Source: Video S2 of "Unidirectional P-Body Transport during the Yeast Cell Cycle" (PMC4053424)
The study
The authors grow Saccharomyces cerevisiae in a microfluidic device whose shallow chambers keep cells in a single layer, and use time-lapse fluorescence microscopy and automated image analysis to follow p-bodies (cytoplasmic granules of translationally silenced mRNA and RNA-decay proteins) in individual living cells.

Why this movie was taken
It is part of the initial survey of wild-type cells. Cells express the p-body component Edc3 fused to GFP (green; p-bodies are visible as foci), overlaid on bright field (grey), which shows cell outlines. The survey used medium with low glucose (0.1%), a condition chosen so that p-bodies are visible while cells can still grow and divide, at 30°C. A title card opens Part I, haploid cells; Part II shows diploid cells. Images were taken every 60 s; the caption says over 14 hours, the main text describes a 10-hour course. No clock is known to be printed, and scale is not given.

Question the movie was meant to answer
Where are p-bodies in the cells over time, and how do they behave as cells grow and divide, in haploids and diploids?

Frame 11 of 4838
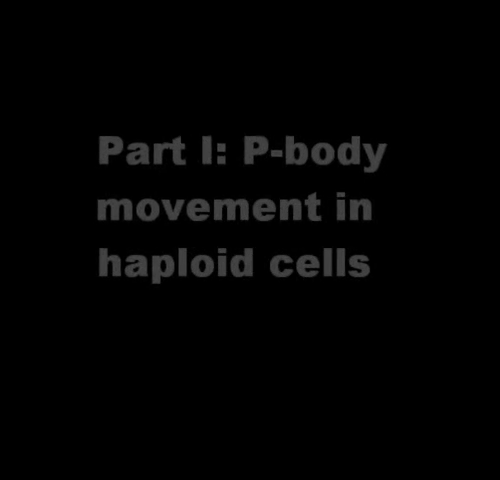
The system is budding yeast managing its mRNA when sugar is scarce. With ample glucose, most mRNAs sit on ribosomes. When glucose falls, other work shows that translation initiation drops within minutes, and the released mRNAs gather with the decapping enzyme Dcp1/Dcp2, the helicase Dhh1, the exonuclease Xrn1 and the scaffold Edc3. Edc3 binds Dcp2 and pairs with itself, helping cross-link these complexes into p-bodies, which have no membrane and keep exchanging components with the cytoplasm. Edc3-GFP should therefore appear both as a diffuse cytoplasmic pool and as foci where it has condensed.

At 0.1% glucose the cells should be short enough of sugar to hold p-bodies yet still able to bud. Each division then poses a problem: a mother passes cytoplasm and organelles to her daughter through a narrow bud neck, some by diffusion, some carried by myosin along actin cables. A p-body could stay with the mother, enter the bud, or dissolve and form anew; one-minute sampling of a single cell layer should help separate these.

No cell is visible yet. The title card announces p-body movement in haploids, which carry one chromosome set and are usually smaller than diploids, so the starting state of their p-bodies remains unknown.

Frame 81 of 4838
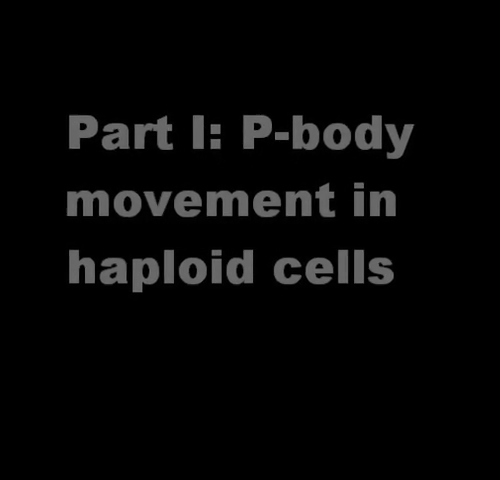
The yeast are still out of view: only the haploid title card has been showing, and it is now fading, so this interval says nothing about Edc3-GFP, budding or p-body position, and no experimental time can be counted from it.

When the cells appear, two features of their first state will matter. If Edc3 is already in foci, the cells had adapted to 0.1% glucose before imaging began, and the movie follows p-bodies being maintained and partitioned; if Edc3 is diffuse and foci then appear, it captures their assembly. The second is how far a focus moves between one-minute images. A granule of p-body size drifting freely in crowded cytoplasm would probably wander across much of a small haploid cell within minutes, so one that stays near the bud neck or at one pole for longer would suggest tethering or confinement, for instance by the vacuole.

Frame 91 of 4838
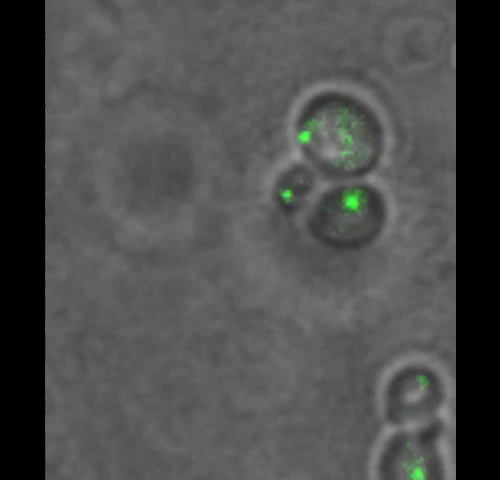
The haploid cells already hold p-bodies when imaging opens, which settles the first question from the last note: they had begun adapting to low glucose beforehand, so the movie starts with p-bodies being maintained, not with their first assembly. Edc3-GFP is concentrated into one dominant focus in each of the three clustered cells, with a fainter, grainy signal through the rest of the cytoplasm, strongest in the largest cell. That is probably the soluble pool exchanging with the condensate. A single large focus per cell could reflect small granules fusing, or one growing at the expense of others.

The smallest cell, probably a bud or recent daughter, carries its own p-body on the side away from its neighbours. It may have inherited it or built it anew; its origin and its mother are not yet clear. In the largest cell the p-body lies against the periphery, but only later images can show whether it is held there.

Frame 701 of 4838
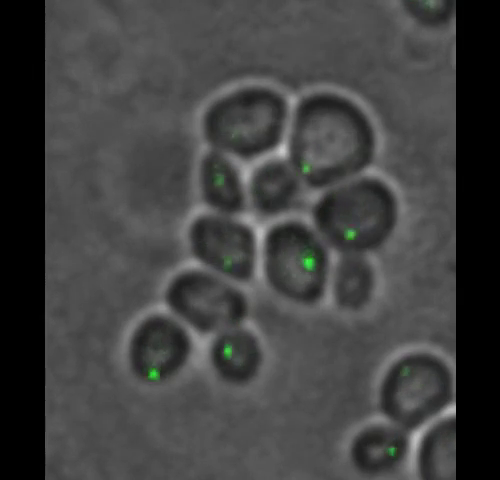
The haploid cells are growing and budding on scarce sugar, and their p-bodies pass into buds. The cluster has gone from three cells to about eleven, and most cells that hold a p-body show one main Edc3 focus.

The largest cell's peripheral focus soon travels to her border with the smallest cell. In the next step that cell, probably her bud, holds a second, brighter focus just inside the border while she keeps only grain; its two foci then become one, probably by fusion. The smallest cell next acts as donor: its focus sits at one pole, a tiny bud emerges there carrying a focus, and the parent is left without one. Two other mothers start dark buds while their foci roam, and each focus is later seen in the bud.

This fits capture on actin cables and transport by a type V myosin such as Myo4, which carries ASH1 mRNA into daughters [PMC3483296]. Dissolving in the mother and re-forming in the daughter remains possible, since these crossings fall between images.

One of those mothers has rebuilt a focus. It lay at the edge where her next bud emerged, yet that bud is still dark.

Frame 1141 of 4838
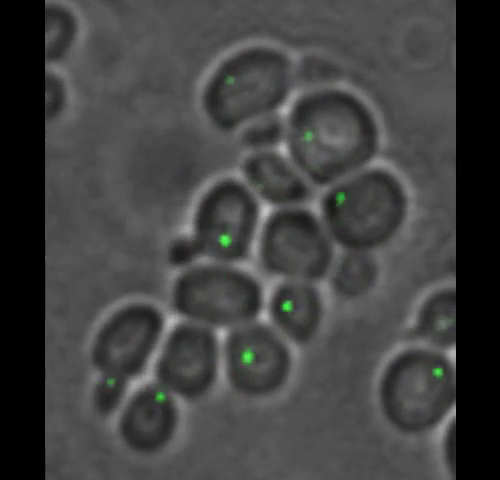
Buds are now repeatedly ending up with the p-body while their mothers are left without one, which favours directed delivery over chance. In the mother at the outer end of the cluster, the Edc3 focus wanders through the cell, stops where a tiny bud emerges, and is next in that bud; she then shows no clear focus. The central mother's focus approaches her new bud and is caught, dimmer, at the neck before one appears in the daughter. This supports passage through the neck, probably by myosin along actin cables, though dissolution and re-formation is not excluded.

The central mother soon regains a focus, probably by condensing Edc3 from her soluble pool, then loses it again as another small neighbouring cell, probably her next bud, gains one.

The mother with a focus beside an empty bud never visibly supplies that bud, which stays dark. Her focus roams, then comes to the edge beside the old neck just as a second bud emerges there; it is next in that new bud, leaving her with grain. Lying near the neck of a growing bud therefore does not guarantee transfer, whereas a freshly emerging site next to it did receive the granule.

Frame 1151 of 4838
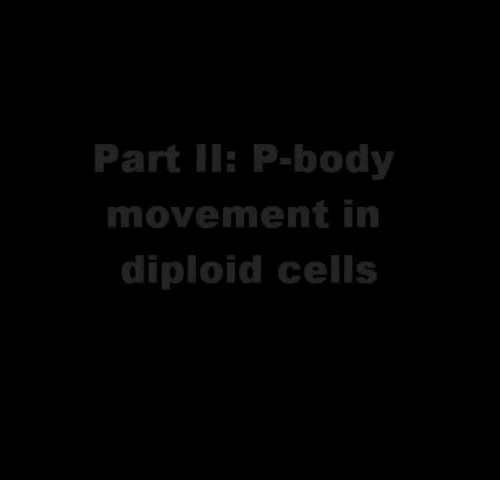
The haploid record has ended and no diploid cell is visible yet, only the Part II title, so this interval adds no new p-body behaviour. In their last image the haploids still differed from cell to cell: some held one bright Edc3 focus, one small bud had a focus while its mother had none, and several cells had none, although all shared the same medium. Nutrient level alone therefore probably does not set who has a p-body; division history may matter too.

Diploids offer a useful test. They are usually about twice the volume, so a focus must travel farther to reach a neck by chance. Other work also shows that haploids bud axially, beside the previous division site, whereas diploids bud from either pole. If foci move to each new bud wherever it emerges, recruitment by the current bud's polarity machinery, with its actin cables, becomes more likely than lingering at an old neck.

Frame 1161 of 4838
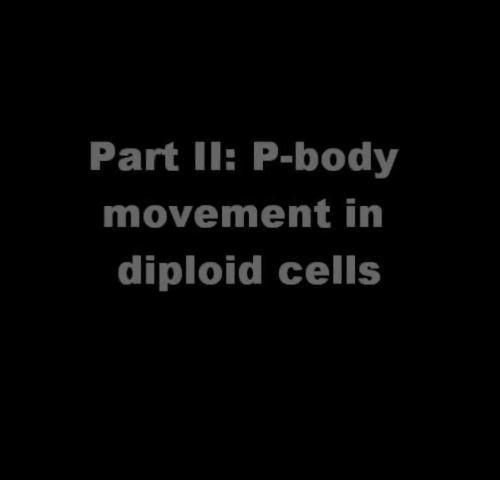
The diploid cells are still out of view behind the Part II title, so nothing here bears on their Edc3-GFP, their budding or where their p-bodies sit, and no experimental time can be counted.

One further point is worth settling before they appear: how many foci a diploid keeps. Diploids have roughly twice the cytoplasm and, if both EDC3 copies carry the tag, about twice the Edc3 at a similar concentration. If condensation depends mainly on concentration and small granules merge or ripen into one, a diploid should still hold a single focus, only larger. If merging is limited by how often granules meet, the bigger cell could carry several. That would change how inheritance is read: with one focus, a bud that gains it leaves the mother empty, as in the haploids, whereas with several, both could keep one without any re-formation.

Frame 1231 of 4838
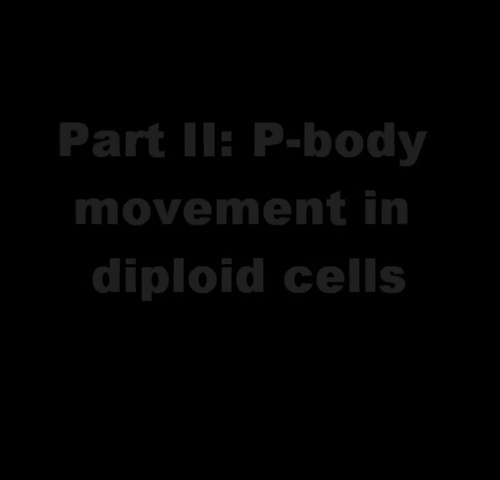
The diploid cells have still not appeared: only their title card has been showing, and it is now fading out, so this interval adds no evidence about Edc3-GFP foci, budding or inheritance, and no experimental time can be counted from it.

When the diploids do appear, what happens in the mother after her bud gains a focus will be as informative as the transfer itself. If she refills by condensing Edc3 from her soluble pool, as the central haploid mother probably did, the delay before a focus returns would give a rough idea of how readily p-bodies nucleate at 0.1% glucose. A long delay would suggest that starting a new condensate is the slow step, so that an inherited p-body gives the daughter something she could not quickly build. A short delay would make dissolution in the mother and re-formation in the bud harder to rule out.

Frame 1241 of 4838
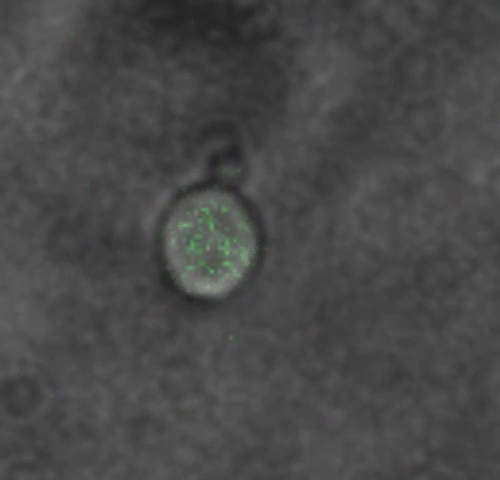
The diploid is budding while most of its Edc3 appears spread through the cytoplasm, unlike the haploids, which each opened with one dominant p-body. The mother, a single oval cell with a small bud at one end, shows a fine, grainy Edc3-GFP signal and no focus that stands out. The grains could be many small granules, but they are faint and irregular enough to be mostly soluble Edc3 at the camera's noise level; a p-body outside the focal plane is also possible.

The bud has only a weak signal near the neck, probably soluble Edc3 entering with the cytoplasm, so there is no sign yet of an inherited p-body. Budding therefore does not visibly require one. If a focus now condenses, this part may capture assembly from the soluble pool, and whether it starts in mother or bud will test the delivery idea. How many foci a diploid keeps is still open.

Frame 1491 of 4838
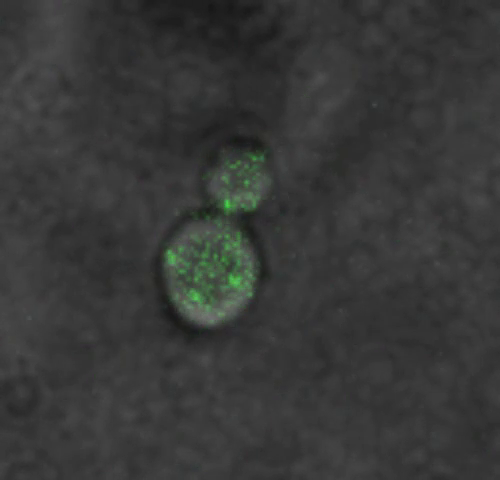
The diploid mother is putting nearly all her growth into the bud: she stays about the same size while it swells to roughly two-thirds of her diameter, as expected when actin cables direct secretory vesicles there. Edc3-GFP fills the bud early, with grain approaching the mother's before any focus stands out, so the soluble pool is shared through the open neck.

Edc3 then condenses, and the first clear focus is in the bud. A compact focus stands out near the bud's far pole, well above the grain, and lasts through several images while the mother shows only grain. It then fades, and all signal briefly drops out, probably an imaging lapse. At the end a weaker spot lies on the bud side of the neck and about three brighter patches sit near the mother's periphery.

No parental p-body was visible beforehand, so the bud probably nucleated its own from shared Edc3, although a granule hidden outside the focal plane could have been carried to the pole. If several small foci persist, diploids can hold more than one. The neck spot and maternal patches are closer to the fluctuating grain, so neither can yet be read as transfer or as stable p-bodies.

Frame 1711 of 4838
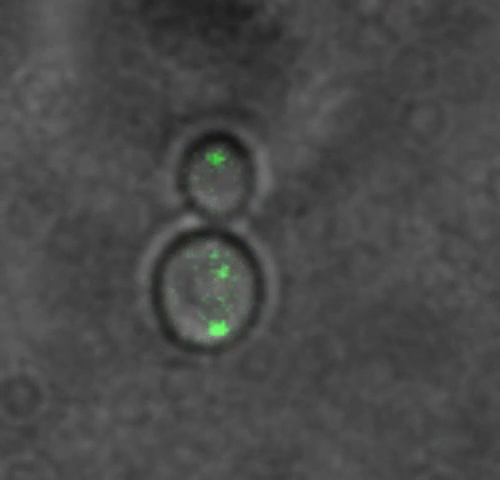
The diploid has now condensed Edc3 into p-bodies in both mother and bud, so here the daughter holds one without emptying the mother, unlike the clearest haploid cases. After the bud's earlier polar focus faded, a brighter one stands out on the mother's side of the neck, with a weaker spot just across it. The mother's focus then moves deep into her cytoplasm while the neck spot lingers on the bud side and disappears, and only afterwards does a compact focus stand out in the bud. This could be delivery of a small granule that then grew, or separate nucleation from Edc3 already shared through the neck; return of the bud's first granule to the mother cannot be excluded either.

The mother's focus wanders between centre and periphery, suggesting no stable anchor. The bud's focus often lies near the neck, then shuttles between there and the far pole, so any hold is temporary. Bud growth has slowed, probably nearing division.

The three earlier maternal patches did not persist as equals: one focus usually dominates, though a smaller second is now visible. The diffuse signal's fading may partly reflect display rescaling, so it cannot measure depletion of soluble Edc3.

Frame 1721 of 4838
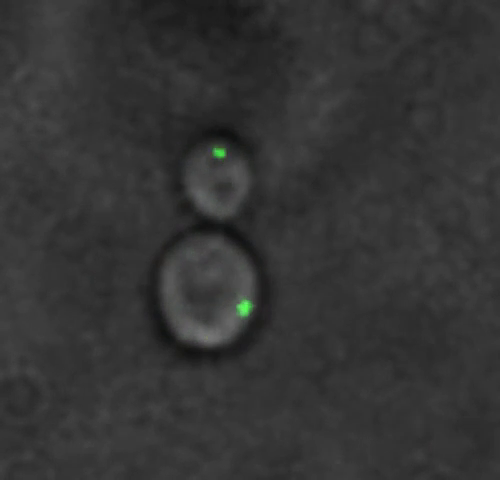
The diploid mother and bud each keep one dominant p-body, so both compartments are still supplied as division probably approaches. The bud's Edc3 focus holds at the pole farthest from the neck. The mother's brightest focus, last seen at her pole opposite the bud, now lies along her side. If it is the same granule, it moved about a third of her width in a single step and then stayed put, moving no nearer the neck.

Her cytoplasm now shows a darker centre, probably the vacuole, with the p-body in the paler rim around it. A large vacuole would restrict a granule to that thin layer, so a peripheral position need not mean tethering to the cortex.

Her smaller second focus is gone, by merging, dissolving or leaving the focal plane. The grainy soluble signal vanished in the same step that focus and contrast changed, so neither loss can be read as Edc3 being drawn into the p-body.

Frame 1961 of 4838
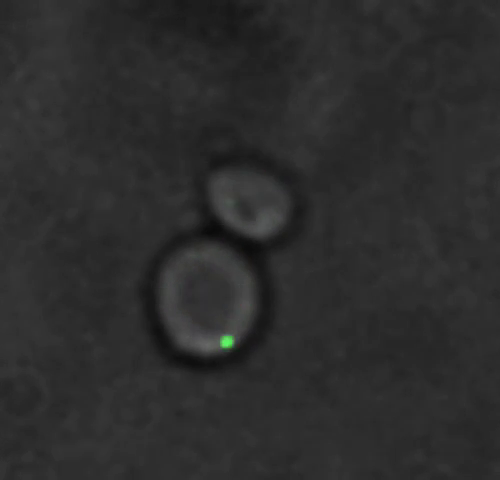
Mother and daughter now appear to be separating. After keeping one alignment, the daughter abruptly swings around the contact point and stays tilted. In other budding-yeast work this fits a finished septum whose chitin link is being digested, so cytoplasmic exchange has probably ended, though the septum itself cannot be seen.

The mother keeps one dominant p-body, but it keeps changing position: one flank, the other, the shoulder near the daughter, then eventually the pole opposite her. Without an emerging bud it shows no lasting preference for the neck, and it ends in the thin cytoplasm around her probable vacuole. A weaker spot near the neck and satellites beside the main focus are brief; they may merge or dissolve, though focus also varies.

The daughter's focus leaves her far pole, dims, partly recovers, and is barely detectable now, so it was not anchored there, contrary to the last note. It may have dissolved or left the focal plane; the mother's retained focus is no evidence of return transfer.

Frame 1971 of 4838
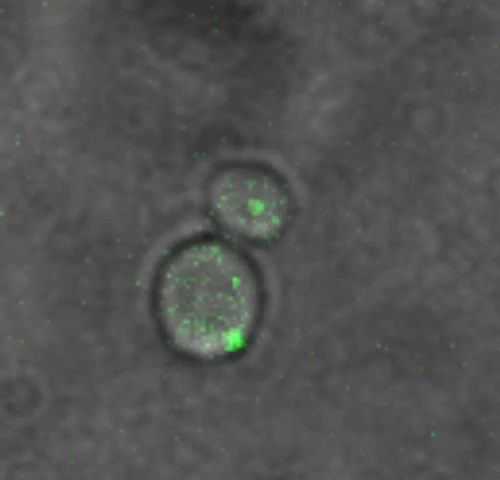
Both diploid cells hold a p-body as they separate. The daughter's compact Edc3 focus now stands out near her middle, while the mother's stays at the pole opposite her. The grainy soluble signal returns in both cells in the same step that focus and contrast change, so the system probably did not suddenly release Edc3 or assemble a granule.

The last note leaned too far in offering dissolution for the daughter's faint focus: her p-body was more likely out of focus or below the display threshold, although rapid re-formation cannot be excluded. If the septum is complete, her p-body must be sustained by her own Edc3, and the mother's fixed focus argues against a transfer now.

The mother also shows a smaller spot along her flank, possibly a second p-body that had been hidden. One dominant focus with occasional small companions would fit granules merging or ripening in the larger diploid cytoplasm, but this spot must persist to count.

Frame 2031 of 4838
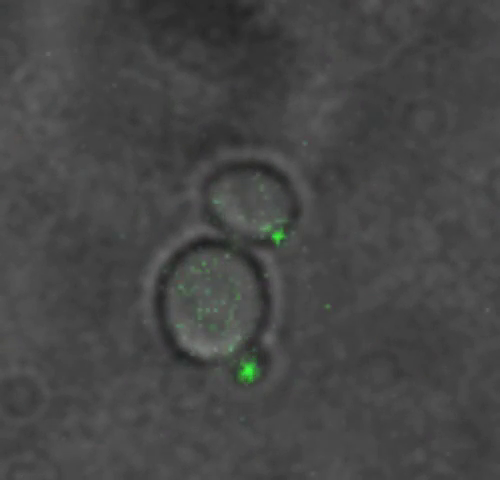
The diploid mother has put her p-body into a new bud. Her Edc3 focus stays at the pole opposite her first daughter before any bud is visible there, remains at the base as a small bud emerges, then abruptly appears inside it while she is left with only grainy signal. The similarly bright focus swaps compartments in one step, which fits passage of an intact granule better than dissolution and re-formation, though the crossing itself is not caught.

Because this bud arose far from the old neck, the p-body probably follows the new polarity site, where Cdc42 and formins organise actin cables for Myo4 or another type V myosin. My earlier reading of that polar position as simply thin cytoplasm around the vacuole now looks incomplete: it was probably early capture at the future bud site.

The first daughter's p-body moves about, then settles at her edge near the mother, possibly at a bud site of her own, though no bud is clear. The mother's flank spot did not persist.

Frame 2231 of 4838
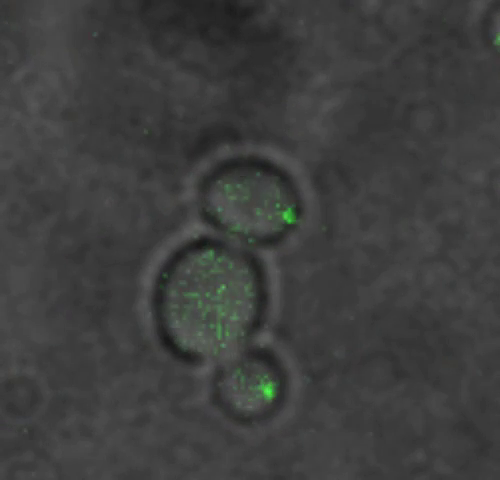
The new bud keeps the p-body it received, and the mother does not replace it while the bud grows to roughly two-thirds of her diameter. The Edc3 focus first hangs back toward the neck and sits almost in it, yet does not return to the mother. It then appears at the bud's far tip, stays there for much of the growth and finally moves to the bud's side. Tip residence would fit myosin delivery along actin cables and holding by the polarity machinery; later release may reflect the switch from tip-directed to uniform growth known from other work.

The mother still shows grainy signal, probably soluble Edc3, but no lasting focus. Having Edc3 therefore seems insufficient for prompt re-formation, so starting a condensate may be slow, which favours transfer of an intact granule.

The first daughter's focus moves inward, fades from view and reappears at her edge without any bud emerging, so my suggestion that it had settled at a bud site is weakened.

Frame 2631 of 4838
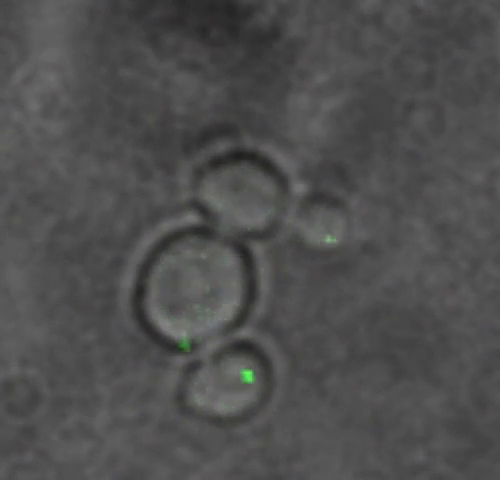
The first daughter has now put her p-body into a bud of her own. Her Edc3 focus waits at her edge and sits in the tiny bud just as it emerges there. It then looks weak and stretched, with a diffuse patch briefly back inside her, before it is compact again in the growing bud while she keeps only grainy signal; the hand-over may therefore falter before it holds. I was wrong to weaken the bud-site reading: the place where her focus reappeared was where she budded. Early capture by the polarity machinery, probably by myosin on actin cables, gains support.

The original mother is rebuilding a p-body. Weak, shifting spots give way to a clearer focus on her flank, now apparently at her pole beside the second daughter. That daughter keeps her own bright focus throughout, which argues against return transfer and favours condensation from the mother's soluble Edc3. Re-formation is thus possible, but in this mother slow.

The second daughter's focus roams, repeatedly nearing the neck without visibly leaving her, as if no longer held at the tip; she has probably divided from her mother by the end. The grain's latest loss coincides with a focus and contrast change, so it does not show depletion.

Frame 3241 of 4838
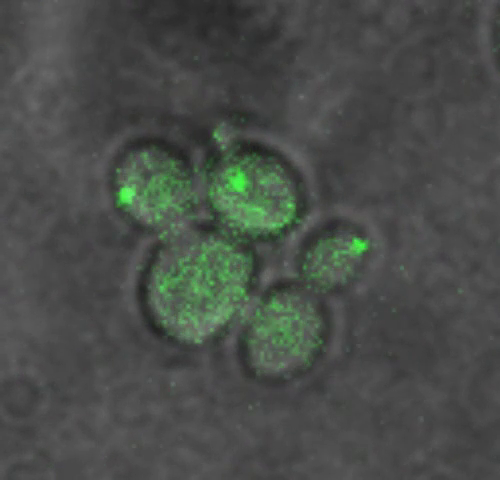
The second daughter has now repeated the sequence seen in her relatives. Her p-body settles at one edge, a bud emerges there, and the Edc3 focus is next in the tiny bud, ending at its tip while she keeps only grainy signal. Her earlier roaming was therefore not lasting release: each polarity site probably recaptures the granule through new actin cables.

The original mother is less tidy. Her rebuilt focus is weak and on the far side when a dark bud, probably hers, appears between her and the first daughter. Only after the bud has grown does a spot show at her edge facing it, with others just inside the bud's base; next a compact focus lies at the bud's far tip. That order fits late capture and passage to the tip, though the spots are faint and assembly in the bud is not excluded. She later shows only passing spots.

The first daughter's previous bud leaves the cluster, probably detached by flow. After a spell without a focus, she shows a weak spot that becomes a bright focus near another tiny bud. She has probably re-formed a p-body from soluble Edc3, although brighter signal throughout the cluster exaggerates the final increase. It has not entered this bud.

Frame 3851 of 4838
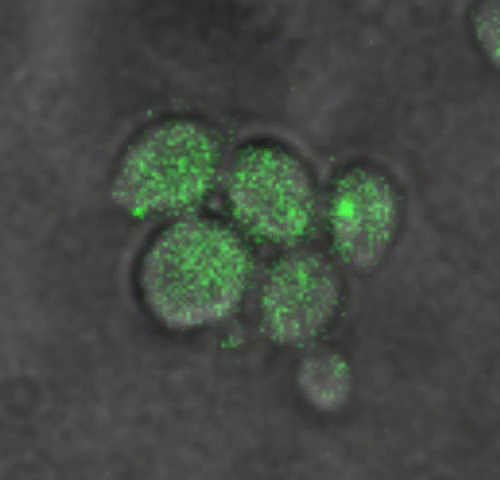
The first daughter has now delivered her rebuilt p-body, completing the step left open in the last note. Her bright focus is gone and an equally compact one sits in the tiny bud, so passage of an intact granule again fits best. It later lies weaker near the neck but does not visibly return to her. The bud then leaves the cluster, probably detached by flow, and she keeps only grainy Edc3.

The second daughter, still without a lasting focus, buds anyway. Her bud starts dark and gains only weak signal at its side, so growth does not wait for a p-body, and a bud gets a bright one mainly when its mother has one to give.

The original mother re-forms a weak focus that moves from her flank to her lower edge and disappears as a small Edc3 patch shows just outside, possibly an incipient bud receiving it.

The second daughter's earlier bud keeps a roaming p-body; the mother's earlier bud has its focus at a tapering edge, perhaps its next bud site.

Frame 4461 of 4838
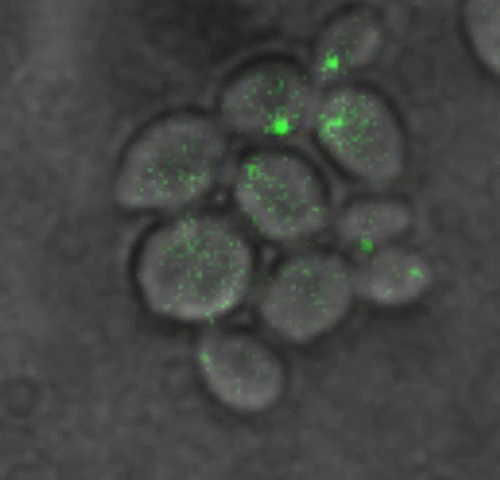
The diploid cluster is now budding almost synchronously, and buds again receive the p-bodies. The second daughter's earlier bud is now a mother: her bright Edc3 focus reappears in a tiny bud, moves from tip to neck side as the bud grows, and does not return. The central cell gathers Edc3 into a bright focus, then loses it as her neighbouring new bud gains one.

The cell with the tapering edge is the most telling. Her focus leaves that edge, crosses the cell to its opposite side, and is next in a tiny bud there, while she keeps only grain. The tapering edge was therefore not her bud site, as I had suggested, and her p-body instead went to the site where a bud did emerge. Waiting at the periphery alone does not predict delivery.

The original mother's outside patch was indeed a bud, and it keeps its p-body as it grows. The second daughter rebuilds a focus that settles at her edge while her poorly supplied bud is still beside her. That bud leaves the cluster, a new one emerges at the focus, and the focus is next in it.

Mothers mostly keep grain or weak patches, so refilling is often not immediate; overall brightness fluctuates too much to measure soluble Edc3.

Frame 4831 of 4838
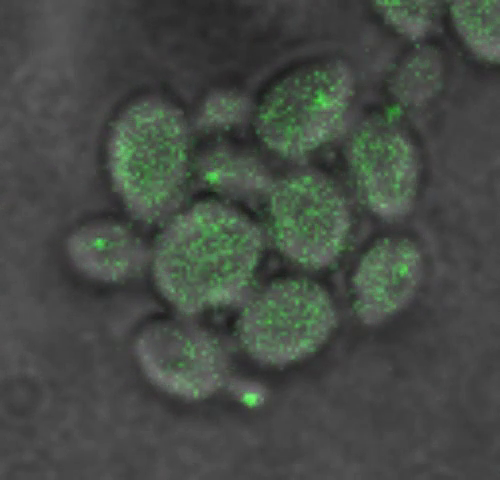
The diploids end as they lived, handing their p-bodies to new buds. The clearest donor is the cell at the cluster's lower edge, probably the original mother's latest bud. Her compact focus stays for a time at the edge facing her neighbours, then crosses to her far side, where a tiny bud emerges dark beside it; the focus is next in the bud, leaving her only grainy Edc3. A focus held at one edge can therefore be redirected as a bud forms elsewhere. Once a bud has actin cables, myosin can probably collect the granule.

The largest cell shows a fainter version: a weak spot lies on her flank as a bud emerges beside it, and that bud then carries a focus.

The central cell is less certain. A compact focus in her faces a new bud wedged between her and her neighbour, then disappears as the bud shows a weak spot, which ends as a compact focus at the bud's far tip. Delivery fits, but assembly and the bud's parentage remain open. The upper cell keeps hers, although an adjacent bud of uncertain parentage has only weak signal, so transfer is frequent but not automatic.

The small right-hand cell leaves, probably carried off by flow.

